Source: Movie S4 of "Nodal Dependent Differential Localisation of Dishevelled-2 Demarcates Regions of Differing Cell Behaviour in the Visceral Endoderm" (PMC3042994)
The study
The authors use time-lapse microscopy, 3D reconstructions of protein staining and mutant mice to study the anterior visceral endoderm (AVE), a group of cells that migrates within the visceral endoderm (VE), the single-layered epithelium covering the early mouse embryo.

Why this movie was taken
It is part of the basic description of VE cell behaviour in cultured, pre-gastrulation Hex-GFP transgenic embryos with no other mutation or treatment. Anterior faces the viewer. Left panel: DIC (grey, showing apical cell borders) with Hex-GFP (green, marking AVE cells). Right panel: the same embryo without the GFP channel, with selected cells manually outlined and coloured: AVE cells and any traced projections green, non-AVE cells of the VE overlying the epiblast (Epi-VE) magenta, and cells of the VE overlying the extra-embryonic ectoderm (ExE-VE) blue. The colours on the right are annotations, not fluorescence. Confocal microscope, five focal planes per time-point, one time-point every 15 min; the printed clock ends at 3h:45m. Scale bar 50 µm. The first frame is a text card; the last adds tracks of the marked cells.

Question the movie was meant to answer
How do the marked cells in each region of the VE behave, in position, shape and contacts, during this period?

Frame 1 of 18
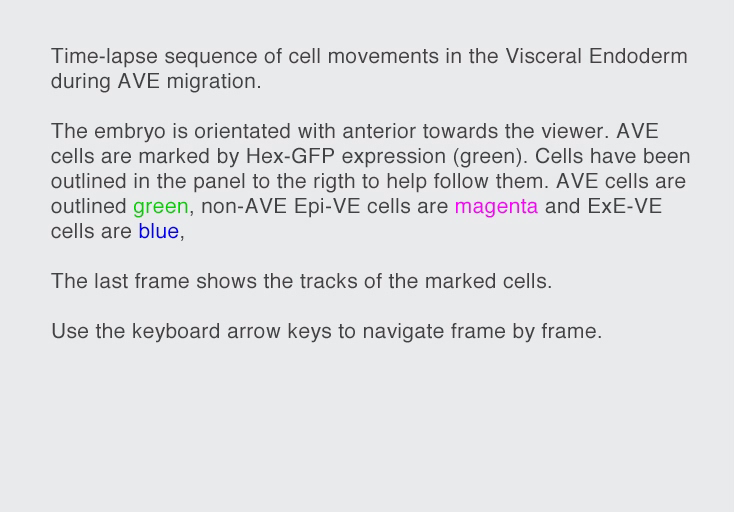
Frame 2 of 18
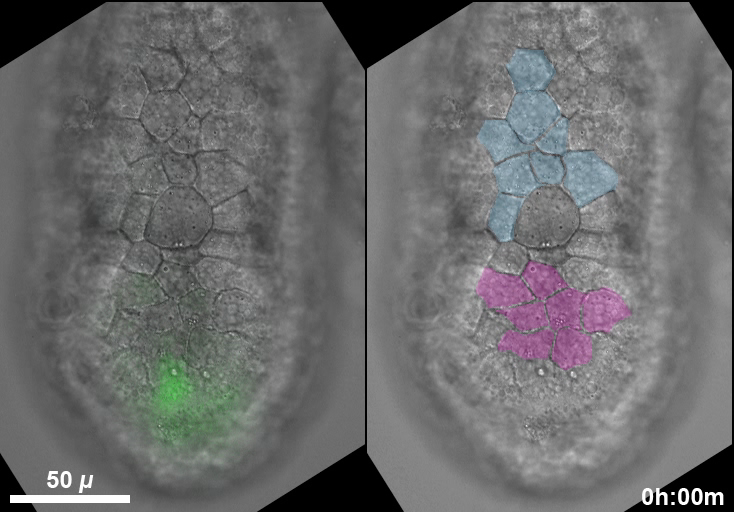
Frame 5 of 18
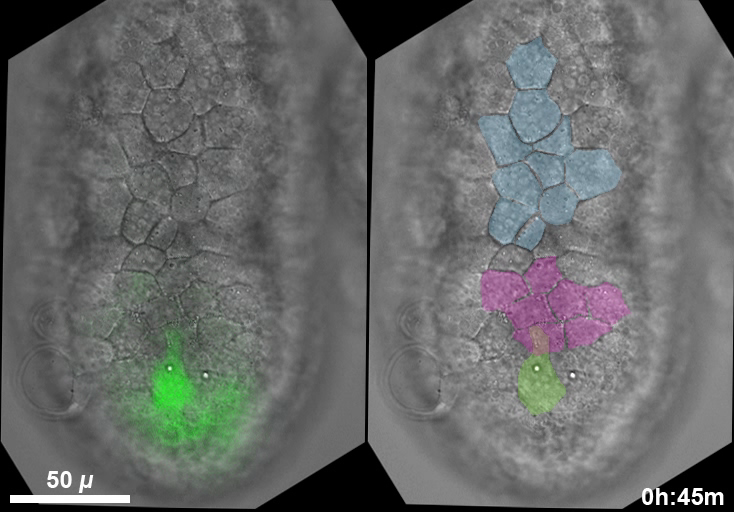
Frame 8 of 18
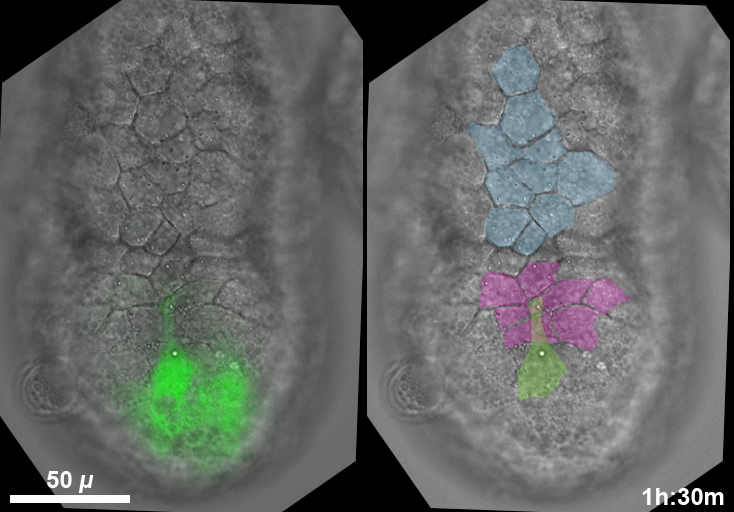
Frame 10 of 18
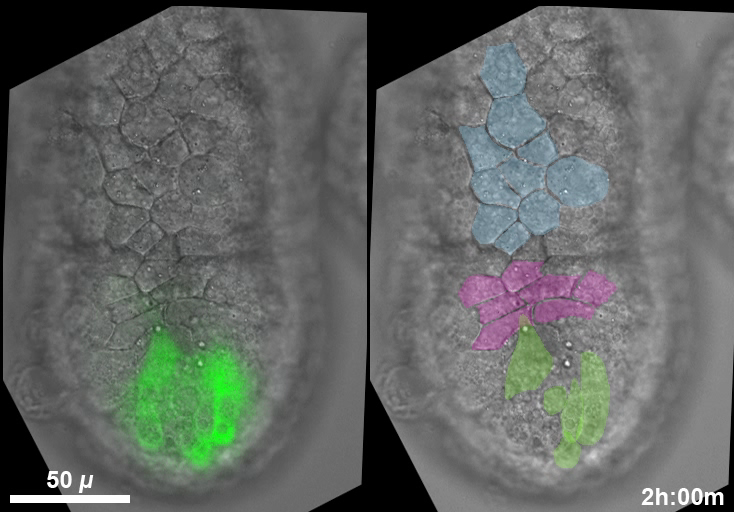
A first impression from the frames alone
Epi-VE cells flatten where the AVE projection reaches, before the AVE body arrives. Seen: the projection grows to about 20 µm by frame 8 and overlaps Epi-VE outlines without a visible gap. The second-row Epi-VE cells become shallow by then, although the AVE cell body has moved only a few micrometres and the most distal Epi-VE cells between them are less flattened. Inference: simple pushing from the body should compress the nearest row first, so this order suggests that the process pulls on, signals to or crowds the basal side of cells one row ahead. Active shape change in the Epi-VE is an alternative.

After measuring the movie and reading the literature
Cells ahead flatten as the migrating cell advances
In one cultured mouse embryo, two surface cells one row ahead of a migrating cell flatten while its long process lies beneath or beside them, but the migrating cell's body advances at the same time, so the movie cannot show that the process causes the flattening.

Anterior visceral endoderm (AVE) cells migrate within an intact epithelium and send long basal processes under the non-AVE cells (Epi-VE) ahead. The first reader proposed that such a process flattens cells one row ahead before the AVE body gets there. The tests that would settle this, ablating only the process, 3D membrane imaging and faster sampling, cannot be run on this movie.

What is seen: 2 of 2 marked second-row cells flatten beside one process in one embryo. Their mean axis ratios fall from 0.67 to 0.39 and from 0.90 to 0.45 between frames 4-6 and 8-10, against an error of about 0.04. The right cell widens and keeps most of its area, so it truly changes shape; the left loses 41% of its area, so tilt or apical contraction may contribute.

The claimed order is not shown. The process extends, withdraws and extends again, and reaching the left cell's edge in frame 4 had no effect by frame 5. GFP shows it under that cell in frame 7, beyond the coloured trace. In the same 15 min interval the body front advances 5.4 µm and the left cell begins to shorten. Across frames 3-10 the flattening follows the body's approach to the ExE-VE, but also the tip's position, while trace length fails to track it. Eight successive frames cannot separate these. Process extension followed by a rapid body step is already known.

Evidence on pushing is mixed. The first-row cell before the body was already shallow in frames 2-5, so it is a poor test; its right neighbour grew rounder to frame 8, as the first reader said. Two cells with no traced process also shorten, by 18-19%, but less than the second row, with loss of area, and one is rounder in frames 6-8. The right second-row cell flattens most when the GFP front does not advance. Movie S5 shows flattening by a broad AVE front, with only part of its outlines measurable; Movie S3 shows no steady flattening.

I favour crowding of labile Epi-VE between the AVE and the static ExE-VE at about 0.60, with active Epi-VE change at 0.20. This is inference, helped by a published vertex model in which AVE-driven pushing makes a crescent of cells at the border. The source paper already reports the distortion, plots lower Epi-VE shape factor, and notes the overlap of processes with cells ahead. Only the joint timing is unreported in what I read, and a local effect of the process remains possible but weakly supported (0.12).

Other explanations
(a) The process pulls on, signals to or crowds the basal side of row 2 (probability 0.12). FOR: the GFP process lies under C or at the B/C/D corner in frames 7-10 while C and D flatten; these two cells shorten most; G, off the process, stays round to frame 8. AGAINST: reach to C's edge in frame 4 had no effect by frame 5; C stays flat when the trace is short (a faint process remains); D changes mostly outside the process; trace length does not track flattening; the body advances together with it. Cause untested.
(b) Active shape change or directed movement of the Epi-VE cells (0.20). FOR: the paper measures neighbour exchange and directional movement of Epi-VE cells and treats AVE movement as part of a broader Epi-VE movement; D widens at nearly constant area; C's large apical loss could be active contraction. AGAINST: nothing here separates it from crowding, and both may act.
(c) Tilt, focal plane or tracing as the main cause (0.08). FOR: C loses 41% of area, A/B/E 15-21%; G's trace jumps. AGAINST: C and D borders are clear in raw DIC from frame 9; D keeps its area while widening; the ExE-VE patch keeps its extent, 190-195 px in frames 5-10.

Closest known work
Nearest: PMC3042994 (source, opened): same movie, reports both the process overlap and the distortion of cells ahead, without linking them in time. Left as new: only the timing, in 2 cells of 1 embryo, that second-row flattening, process extension and body advance run together.
PMC2914637, Migeotte 2010 (opened, passages): leading AVE cells extend long basal lamellae that extend, partly retract and re-extend; the body shows little net movement, then moves rapidly along the projection; shapes of Hex-negative cells turn irregular during migration and stay regular in Rac1 mutants. No row-by-row flattening found in the passages read.
PMC3274502, Trichas 2012 (opened, passages): crescent of elongated Epi-VE cells at the border, reproduced in a model by AVE cells pushing. No process-triggered local effect.
PMC4216468, review 2014 (opened, passages): basal projections as a possible driver of intercalation; no effect on overlain cells found.
PMC11511681, 2024 (opened, passages): basal projections longer in Sema6d mutants; says their specific role in migration remains unknown.
PMC6553843, 2019 (opened by keyword): VE cell division and AVE migration; nothing on projections deforming neighbours found.

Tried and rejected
Automatic segmentation failed or leaked; one syntax error and one missing file; replaced by hand polygons and a rerun. Rejected: steady growth of the process; whole-image scaling, as the ExE-VE patch keeps its extent; G as evidence after frame 8, as its border is unclear. Weakened by the added test: A and E as controls for crowding, because they lose area and A is rounder in frames 6-8. Outlines in S3 and S5 closed only in part.

